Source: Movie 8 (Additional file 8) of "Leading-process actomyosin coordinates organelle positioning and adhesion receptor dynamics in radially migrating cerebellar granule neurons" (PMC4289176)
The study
The authors culture cerebellar granule neurons from 7-day-old mice and use time-lapse imaging to study how organelles and adhesions are positioned in these cells, and whether the actomyosin cytoskeleton is involved, including with drugs that act on myosin II or F-actin.

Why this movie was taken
It is the untreated control for recordings of the Golgi apparatus in neurons that are not migrating. Cells were nucleofected with GalNAcT2-YFP (green, Golgi apparatus) and H2B-mCherry (red, nucleus). Spinning disk confocal; z-stacks of 13 sections, 10 µm thick, were collected. Recordings lasted 5 min, with a stated interval of 15 s, and were repeated every 10 min for 1 h. The caption describes two planes (left t = 0, right t = 60 min), but the frames show one panel, so which recording this is remains unsure. The printed clock (hours:minutes:seconds) runs from 0 to about 5 min 4 s over 20 frames, about 16 s apart. Scale bar 10 µm.

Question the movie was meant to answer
What do the position and shape of the Golgi label do over about 5 min in an untreated, non-migrating neuron?

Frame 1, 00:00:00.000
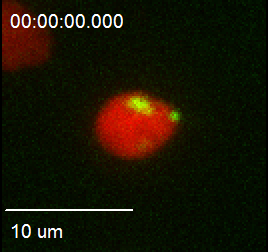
This is a cerebellar granule neuron, a very small cell whose nucleus, marked by H2B-mCherry on chromatin, fills most of the soma and leaves only a thin rim of cytoplasm for its organelles. GalNAcT2-YFP is a glycosyltransferase resident in Golgi membranes, so it reports where the stacks lie. In animal cells generally, dynein draws Golgi membranes along microtubules toward the centrosome, while actin and myosin II influence their shape and the budding of carriers. In migrating granule neurons, Golgi and centrosome often occupy the cytoplasm ahead of the nucleus. This untreated, non-migrating cell sets the baseline against which drugs acting on myosin II or F-actin can be judged: how much does the Golgi move and reshape on its own within minutes?

At the start, the Golgi is not one compact mass. An elongated main body, about 2 µm long, lies along one flank of the nucleus, and a separate element just under 1 µm across sits at the nucleus's tapered end. A faint third patch appears toward the opposite flank. The main body overlaps the chromatin signal, probably because it lies above or below the nucleus in the z-stack. The tapered end may face a neurite, but no membrane marker shows one, and thin connections between the elements could be too dim to detect.

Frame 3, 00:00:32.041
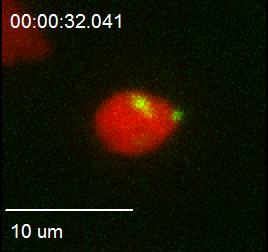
Within half a minute the Golgi changes shape while keeping its overall layout, so its membranes are being remodelled or turned locally, with no relocation across the soma. The main GalNAcT2-YFP body stays on the same flank of the nucleus, but progressively narrows from a broad patch to a slimmer, more steeply angled streak, with its brightest part now concentrated in a small core. The element at the tapered end stays separate and holds its place to within 0.1 µm, while the nucleus drifts about 0.2 µm beneath it.

Small pulls from microtubule motors and actomyosin probably produce such reshaping, though this movie cannot tell them apart. Rotation of a flattened ribbon, or drift in focus, could also make it look narrower. The faint third patch brightens slightly, then falls to about two thirds of its starting level but remains detectable. This fits membrane moving out of focus as well as dispersal; such a weak signal cannot show Golgi loss. The nucleus shows no net advance beyond a slight drift shared with the neighbouring nucleus, as expected of a non-migrating neuron.

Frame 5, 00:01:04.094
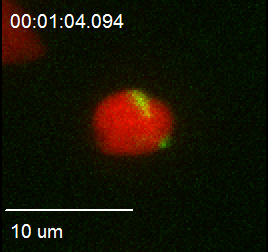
The Golgi's layout now changes: the small GalNAcT2-YFP element slides around the nuclear margin toward the opposite flank, covering about 2.4 µm in 32 s and travelling roughly twice as far in the second 16 s (1.6 µm) as in the first (0.8 µm). It swings by about 40° around the nucleus while the main body shifts by only about 5°, so field drift or in-plane rotation of the whole cell cannot explain the move. An out-of-plane roll of the soma could still contribute.

The nucleus moves only about 0.3 µm, in step with its neighbour's drift, but its tapered end retracts and rounds while a corner appears on the far side. Shared forces may act on nucleus and Golgi, or the element may be slipping through cytoplasm freed by the rounding. Even its faster step averages only about 0.1 µm/s, against roughly 1.2 µm/s for dynein runs in human cells (PMC13016606). That suggests interrupted motor transport or actomyosin flow without deciding between them, since a brief fast run between frames would be missed.

The main body spreads from its bright core into an even streak reaching the nuclear edge, so the earlier concentration was transient. The third patch is still faintly detectable, against real loss of membrane.

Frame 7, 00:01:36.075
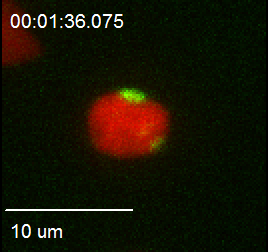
The main Golgi body now gathers into a compact cap at the nuclear margin, while the small element's slide slows. Within the first 16 s, the main GalNAcT2-YFP body swings from a streak across the chromatin to a short, bright ellipse along the nuclear edge, moving about 0.8 µm, then holds there. Such a quick shift followed by a pause fits a brief pull, from motors or cortical actomyosin, that then relaxes or meets resistance. In those same 16 s the nuclear outline hardly changes and the small element stays within about 0.1 µm of its place relative to the nucleus. An out-of-plane roll of the whole soma is therefore a less likely sole cause, though it could contribute. The brightening probably reflects tighter packing or a more edge-on view, not new enzyme.

The small element creeps inward by about 0.7 µm over the whole interval, about half of it shared with a slight drift that the neighbouring nucleus also shows. It dims as it overlaps the chromatin, while the third patch becomes clearer, supporting persistent membrane rather than loss. The nuclear corner has rounded off, so that deformation was transient.

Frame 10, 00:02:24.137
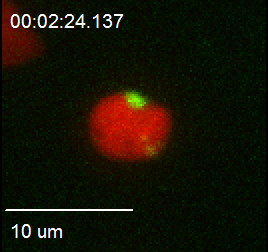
The Golgi has settled into a roughly stable arrangement and now fluctuates locally. The main GalNAcT2-YFP body moves only about 0.4 µm, much of it shared with the nucleus, but shortens from about 2 to 1.6 µm and tilts more steeply. Beside it the nuclear outline dents, so the Golgi sits in a shallow notch. In other cells, the Golgi and centrosome often lie in such a hollow. Here membranes, or cytoskeleton around them, may press on the nucleus, or the nucleus may be deforming around them.

The small element no longer slides steadily: its brightest part shifts inward along the nuclear margin, returns, then shifts inward again. Back-and-forth motion fits competing pulls or loosely tethered membrane better than sustained transport, although redistribution within an elongated element would look similar. In the last 16 s, the third patch moves about 0.7 µm toward it. A shared link is possible, but no bridge or fusion is visible, and roll or focus changes could alter their spacing.

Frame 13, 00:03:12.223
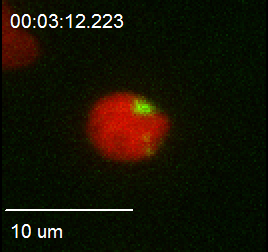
The main Golgi body is moving again, so the earlier settling was a pause, not a stable state. It barely shifts in the first 16 s, then slides along the nuclear margin toward the newly tapering end, by about 0.3 µm and then 0.5 µm. The nucleus hardly changes place, but it turns: its chromatin pattern rotates by about 16° over the 48 s, in the same sense as the Golgi, which swings by about 26°. Part of the slide may therefore be nucleus and Golgi turning together, with the Golgi going further. In migrating cerebellar granule cells, nuclear rotation has been attributed to kinesin-1 (PMC11310688), but no motor is visible here.

The nuclear notch, at most about 0.2 µm deep, shifts around with the GalNAcT2-YFP body and becomes shallower, while the end ahead of it sharpens into a corner. The shared turn strengthens the idea of mechanical coupling between the nucleus and the Golgi or its surrounding cytoskeleton, but not which drives which. At about 0.03 µm/s, the slide probably reflects slow cytoskeletal pulling or flow more than an uninterrupted motor run.

The two weak patches stay about 1 µm apart at the start and end. The outer one briefly stretches along the margin, then becomes compact again. Their earlier approach has not continued, so nothing here suggests they are merging.

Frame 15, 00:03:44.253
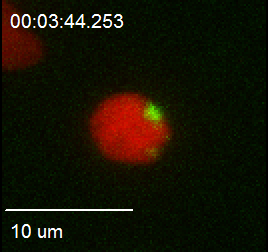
The Golgi elements are regrouping: the inner weak patch leaves its outer partner and closes on the main body, while the main body keeps sliding toward it along the nuclear margin. Their centre-to-centre spacing falls from about 2.4 to 1.4 and then 0.9 µm. The patch becomes a dim extension of the main GalNAcT2-YFP body, as fusion, docking or simple overlap would, and it might partly be the main body spreading. The outer patch barely shifts, so the inner patch travels independently, probably by dynein-driven gathering or actomyosin flow, although an out-of-plane roll could bring the two together in projection.

The main body covers about 0.9 µm, faster in the first 16 s. Roughly a quarter matches the nucleus's own shift, and the neighbouring nucleus drifts similarly. The body turns to lie along the margin as the nuclear corner ahead blunts and the notch becomes shallower. These changes coincide again, supporting coupling between Golgi and nucleus without revealing the force.

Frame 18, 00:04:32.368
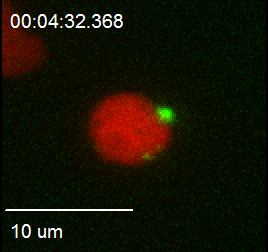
The main Golgi body pulls away from the chromatin's face and gathers into a compact cluster in a pocket of cytoplasm beside the nucleus. Relative to the nucleus, GalNAcT2-YFP shifts about 0.7 µm in the first 16 s, then creeps a further 0.35 µm over the next 32 s. This is another quick shift followed by slower movement, as intermittent pulling by motors or actomyosin would give.

The nuclear outline may be slightly hollowed beside the cluster, but only by about 0.1 µm, too little to separate from ordinary unevenness of the outline. The Golgi thus leaves the nuclear surface without clearly deepening the notch, and any push between them need not be strong here. The dim extension shrinks into the main body, which favours gathering, though close packing would look the same as fusion. Meanwhile the weak outer patch moves about 0.6 µm along the margin away from the main body, so the gathering is only partial. Both elements shift in the same rotational sense around the nucleus, the outer patch somewhat further, so their separation grows. An out-of-plane roll could still contribute.

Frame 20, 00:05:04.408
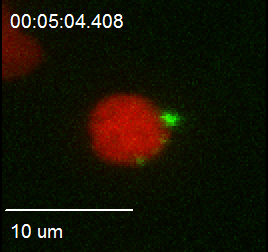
The main Golgi body keeps edging along and away from the nucleus and loses its compact shape, so the tight cluster was another passing state. GalNAcT2-YFP moves obliquely by about 0.2 µm and then 0.3 µm, going further around the nuclear margin than outward, while the nucleus hardly shifts; the body lengthens, then becomes irregular with a point toward the chromatin. Uneven pulling on a flexible membrane stack could do this, as could a roll of the soma.

A weak patch reappears at the nuclear margin about 1.5 µm from the main body. It may have split off, moved in from the faint streak already along that margin, or returned to focus, so the earlier regrouping was not shown to be lasting fusion. The outer patch moves about 0.7 µm farther away in the last 16 s. The nuclear outline beside the Golgi is now smooth, with no measurable notch.

Over five minutes, this untreated Golgi stays beside a nucleus that scarcely changes place but slowly turns. Since 1:20 the chromatin pattern has rotated by about 50°, and the main Golgi body has swung around by about 65° in the same sense. The Golgi thus partly turns with the nucleus, while also moving along it and reshaping by itself. Whether myosin II drives any of this needs the drug recordings.

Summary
In a granule neuron, the nucleus fills most of the soma, so Golgi membranes must arrange themselves in the thin cytoplasm around it. In animal cells generally, dynein gathers these membranes near the centrosome, and actomyosin affects their shape and position. Here GalNAcT2-YFP shows a main body beside the nucleus and weaker separate elements. By 1:04 the small element had slid around the nuclear margin and the main body had narrowed into a streak. The main body then gathered into a cap (by 1:36), paused, and shortened (2:24). From about 2:56 it slid along the margin, apparently took in or overlapped a weak patch (3:44), moved off the chromatin into adjacent cytoplasm (4:32), and became irregular (5:04). Movement came in bursts and pauses. The nucleus nearly kept its place but changed outline and slowly turned, in the same sense as the main body and small element. This fits intermittent cytoskeletal pulling or flow, partly shared with the nucleus, but neither the motors nor the filaments are visible, and an out-of-plane roll of the soma could contribute.

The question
The Golgi label is dynamic in both position and shape, yet stays close to the nucleus. Between 0:00 and 5:04 the main body ends about 2.6 µm from its start, or roughly 3 µm relative to the nucleus, in steps averaging 0.26 µm per 16 s. In the paper's blebbistatin file the same measurement gives only 0.06 µm per step, so these steps are well above measuring error; that file shows one panel, and whether it precedes or follows the drug is unclear. The body changes from an elongated shape to a streak (1:04), a compact ellipse (2:24), a marginal body (3:44) and an irregular cluster (5:04). Weak patches move, fade and reappear without clear fusion or fission. The movie answers the descriptive question clearly for this cell in projection, but only partly overall: it is one neuron, nuclear turning, roll or focus may contribute, the recording's identity is unsure, and the mechanism is untested.

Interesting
First, the nucleus turns while staying in place. From 1:20 to 5:04 the chromatin pattern rotates by about 50°, and the main Golgi body swings about 65° around the nucleus in the same sense. From 1:20 to 3:12 the two match closely, near 30° each; later the Golgi goes further. The main body also finishes almost where the small element began, relative to the nucleus. In migrating granule cells, kinesin-1 has been reported to rotate the nucleus, and loss of Nesprin-2 reduces rotation (PMC11310688), so a shared perinuclear microtubule system is a reasonable guess. I am fairly sure of the turn after 1:20, less so before. Centrosome and membrane labels, bleached marks on chromatin, and loss of Nesprin-2 or kinesin-1 would test this.

Second, a shallow nuclear notch accompanies the main body, deepest (about 0.2 µm) from 2:08 to 2:56, moving with it and then fading by 3:44 as the Golgi slides on. This could reflect force passing between nucleus and Golgi or its surrounding cytoskeleton. I am moderately sure of the association at that stage, not of any later deepening. Lamin imaging in three dimensions, with LINC complexes disrupted, would test it.

Third, weak elements move separately from the main body, and one approaches it against the turning of the nucleus, so the Golgi may not be one continuous ribbon. I am moderately sure they are separate in view, but dim bridges could be missed. Photobleaching one element and watching for recovery, with GM130 staining or electron microscopy, would test continuity.

